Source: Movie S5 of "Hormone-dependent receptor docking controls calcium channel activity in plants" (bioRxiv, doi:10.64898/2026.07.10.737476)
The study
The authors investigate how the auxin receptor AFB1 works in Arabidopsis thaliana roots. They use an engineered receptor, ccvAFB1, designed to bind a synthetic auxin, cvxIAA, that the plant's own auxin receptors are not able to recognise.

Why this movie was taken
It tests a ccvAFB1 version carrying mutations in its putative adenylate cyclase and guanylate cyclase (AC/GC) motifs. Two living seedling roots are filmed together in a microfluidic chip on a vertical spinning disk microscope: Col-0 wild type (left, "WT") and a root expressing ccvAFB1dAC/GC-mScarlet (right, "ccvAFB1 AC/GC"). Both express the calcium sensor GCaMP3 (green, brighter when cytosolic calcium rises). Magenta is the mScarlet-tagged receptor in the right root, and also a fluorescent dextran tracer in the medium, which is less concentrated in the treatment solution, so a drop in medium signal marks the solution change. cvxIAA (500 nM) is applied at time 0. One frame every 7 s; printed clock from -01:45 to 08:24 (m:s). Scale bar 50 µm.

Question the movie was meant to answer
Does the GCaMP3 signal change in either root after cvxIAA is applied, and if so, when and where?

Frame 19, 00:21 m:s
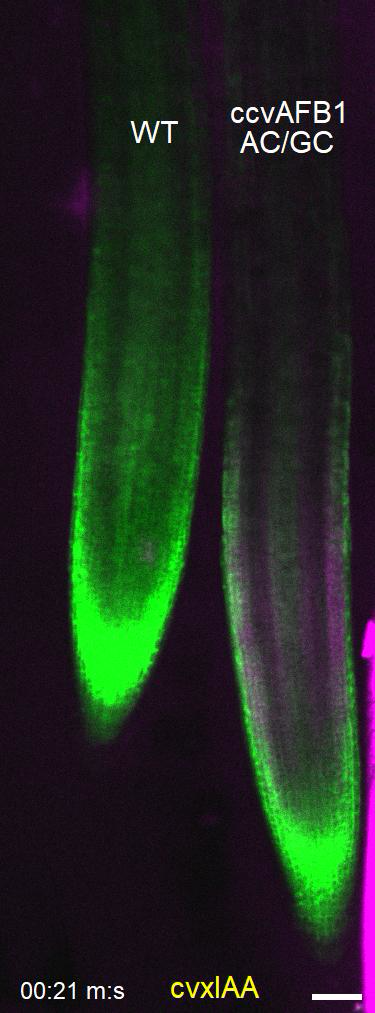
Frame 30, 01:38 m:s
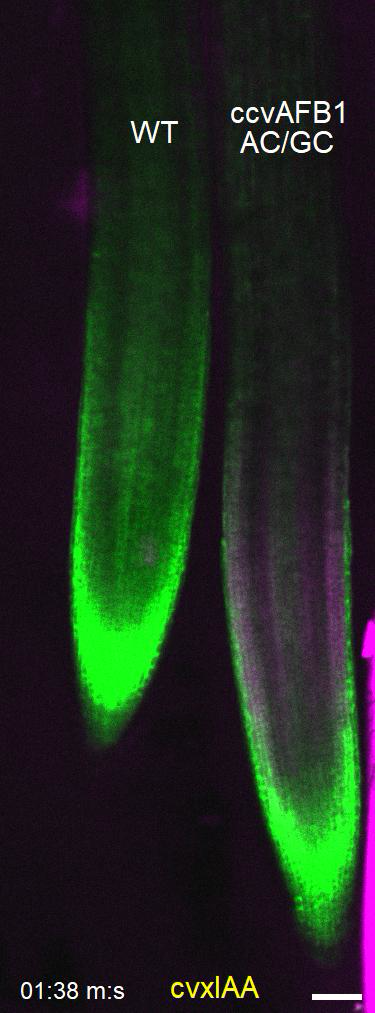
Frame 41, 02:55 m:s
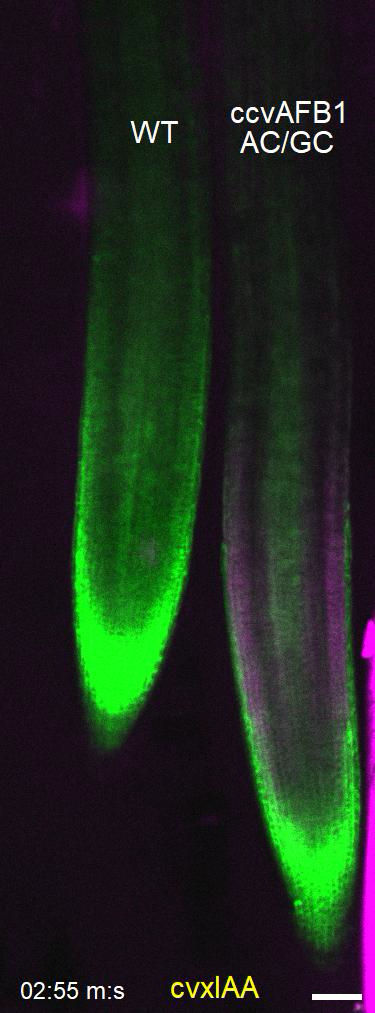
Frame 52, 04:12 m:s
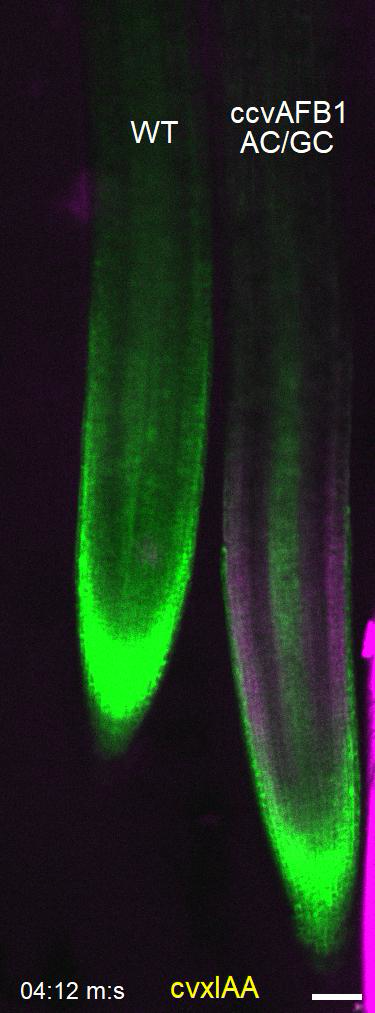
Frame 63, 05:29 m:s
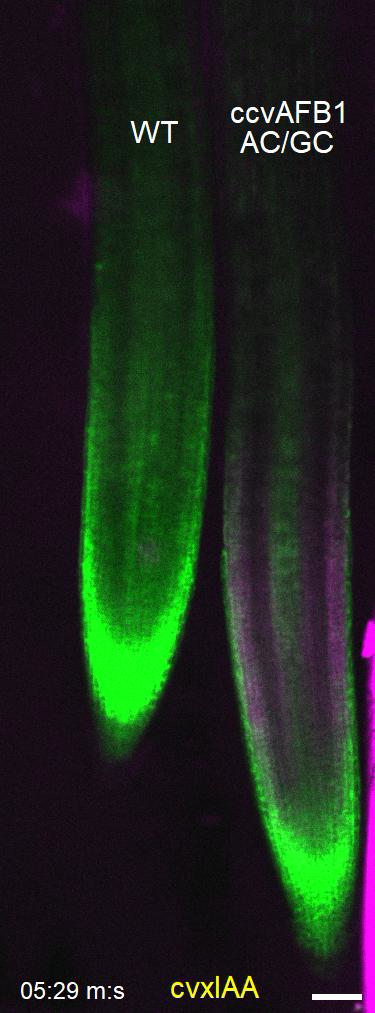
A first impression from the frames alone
Delayed, slower second calcium rise that passes inward and peaks in the stele. Seen: the outer transient is largely over before GCaMP3 rises centrally. The intermediate layers rise first, then the edge of the stele (about 02:20 to 02:34), then its centre, which peaks near 03:23 to 03:44 (frames 45 to 48) and fades slowly. The intermediate layers drop back as the centre peaks, and the wild type shows no such strand. Seen: mScarlet receptor is already present in the stele at roughly half the outer level. Inference: the delay of about two minutes is not explained by missing receptor. Candidates are an inward cell-to-cell relay, slow cvxIAA penetration, or different stele channels. The background says nothing about a second, tissue-specific phase.

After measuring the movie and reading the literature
Delayed calcium wave in the root's core
In both filmed roots carrying an engineered auxin receptor, calcium rose first in the outer cells and then, roughly one to three minutes after treatment, in the central vascular strand, later and later toward the tip; neither wild-type root did this, and the paper's graphs cover only the epidermis.

What could not be tested comes first: the movies contain no tissue-restricted receptor, dose series, local application or channel mutant, so they cannot say why the core responds late. There is one root per construct.

What is seen is solid. In Movie S5 the outer cells rise within 21-35 s of cvxIAA and are back near or below baseline by 210 s in the lower strips. The stele then has its own rise, to 1.6-1.95 times its starting level, peaking at about 180-210 s in the transition zone and meristem. Movie S1, with the unmutated receptor, repeats it with peaks of 2.1-2.6 at 126-182 s. That is 2 of 2 receptor roots and 0 of 2 wild-type roots. Flat mScarlet in the same S5 strip argues against a focus shift. High in the S5 root the two phases overlap.

The order is inward: the stele centre rises after the stele edge in 59 of 67 side-bands from the two roots, with 4 ties and 4 reversals and a median lag of 7-21 s. The layers farther out are less clear, with a second rise detected in only about half of the bands at r/R 0.52-0.62.

The stele rise also comes progressively later toward the tip, at an apparent 5.7 and 6.0 um/s, about 2.1 cm/h. Dindas and colleagues reported an auxin-evoked wave crossing inward at 0.5 cm/h and running tipward in the stele at 1.56 cm/h. What is left as new is the setting: bath ligand acting through engineered AFB1, with or without the AC/GC mutations.

I do not claim a wave propagating down the stele. The edge leads the centre at nearly every level and already carries the tipward delay, which fits late local arrival of ligand from outside. Homogeneous diffusion explains S1's radial timing about as well as anything, but S5 crosses its inner half too fast for it, so a barrier or relay is needed there. Against a purely bulk-exchange account, S1's medium changed more slowly than S5's, yet its stele responded sooner. Receptor is present in the stele at roughly 0.6 of the outer signal (Fig. 1A), so the first reader is right that missing receptor is an unlikely cause.

The source paper measured epidermal cells. Figs 1B-C, 3A and S3A-C plot that signal, including a second peak near 340 s that is later than the stele phase; Fig. 4 has no calcium data. I found no mention of the stele phase in the passages read or the supplement search.

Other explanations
(1) Self-propagating calcium/electrical relay, inward and then tipward in the stele: about 28%. For: near-linear front in 2 of 2 roots at 2.05 and 2.16 cm/h, inward speed about 0.3-0.6 cm/h (derived), the same order as the published auxin-evoked wave, 1.56 and 0.5 cm/h. Against: edge leads centre in 59 of 67 side-bands and already carries the gradient; whole root bathed, so an apparent front needs no propagation. S1's left epidermis itself has a tipward delay of about 22 s. (2) Different stele channels or slower coupling as the sole cause: about 4%; does not give the inward order. (3) Focus, bleaching or stray light: below 2%; mScarlet flat, WT falling, epidermis back near baseline. (4) Flow or medium change: below 2%; 0 of 2 WT roots. (5) The paper's epidermal second peak near 340 s: not the same event, as the stele peaks at about 126-231 s.

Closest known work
PMC5862985 (Dindas 2018; opened): nearest. IAA injected into one Arabidopsis root hair evokes a calcium wave that crosses to the root centre (0.5 cm/h) and, on reaching the stele, moves tipward at 1.56 cm/h; auxinole-sensitive, TIR1/AFB and CNGC14 model. Same: inward, then tipward in the stele, speeds of the same order. Left as new: it is seen with bath ligand acting through an engineered AFB1, with and without the AC/GC mutations (one root each). PMC7503278 (opened by keyword): cell-type GCaMP3 timing differs for ATP, glutamate, Al, salt; no auxin test in passages returned. PMC10414970 (opened by keyword): AUX1-AFB1-CNGC14 and surface pH; no stele calcium phase in passages returned. PMC10286661 (opened by keyword): ATP-evoked biphasic root calcium; no match for stele. Shih 2015 and Serre 2021 not found in the searches and not checked.

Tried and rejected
First kymograph with a high edge threshold cut into the root in dim zones and was redone. The far-left outer bin of S5 rows 330-430 is unreliable late (edge drift). A stele dip below baseline before the rise (0.79 at about 105 s, S5 rows 450-550) only modestly exceeds WT bleaching and is not uniform; not claimed. My earlier reading that the tipward front runs within the stele was narrowed after a check: the stele edge carries the gradient too. Label rows were excluded from the a check stele fits.

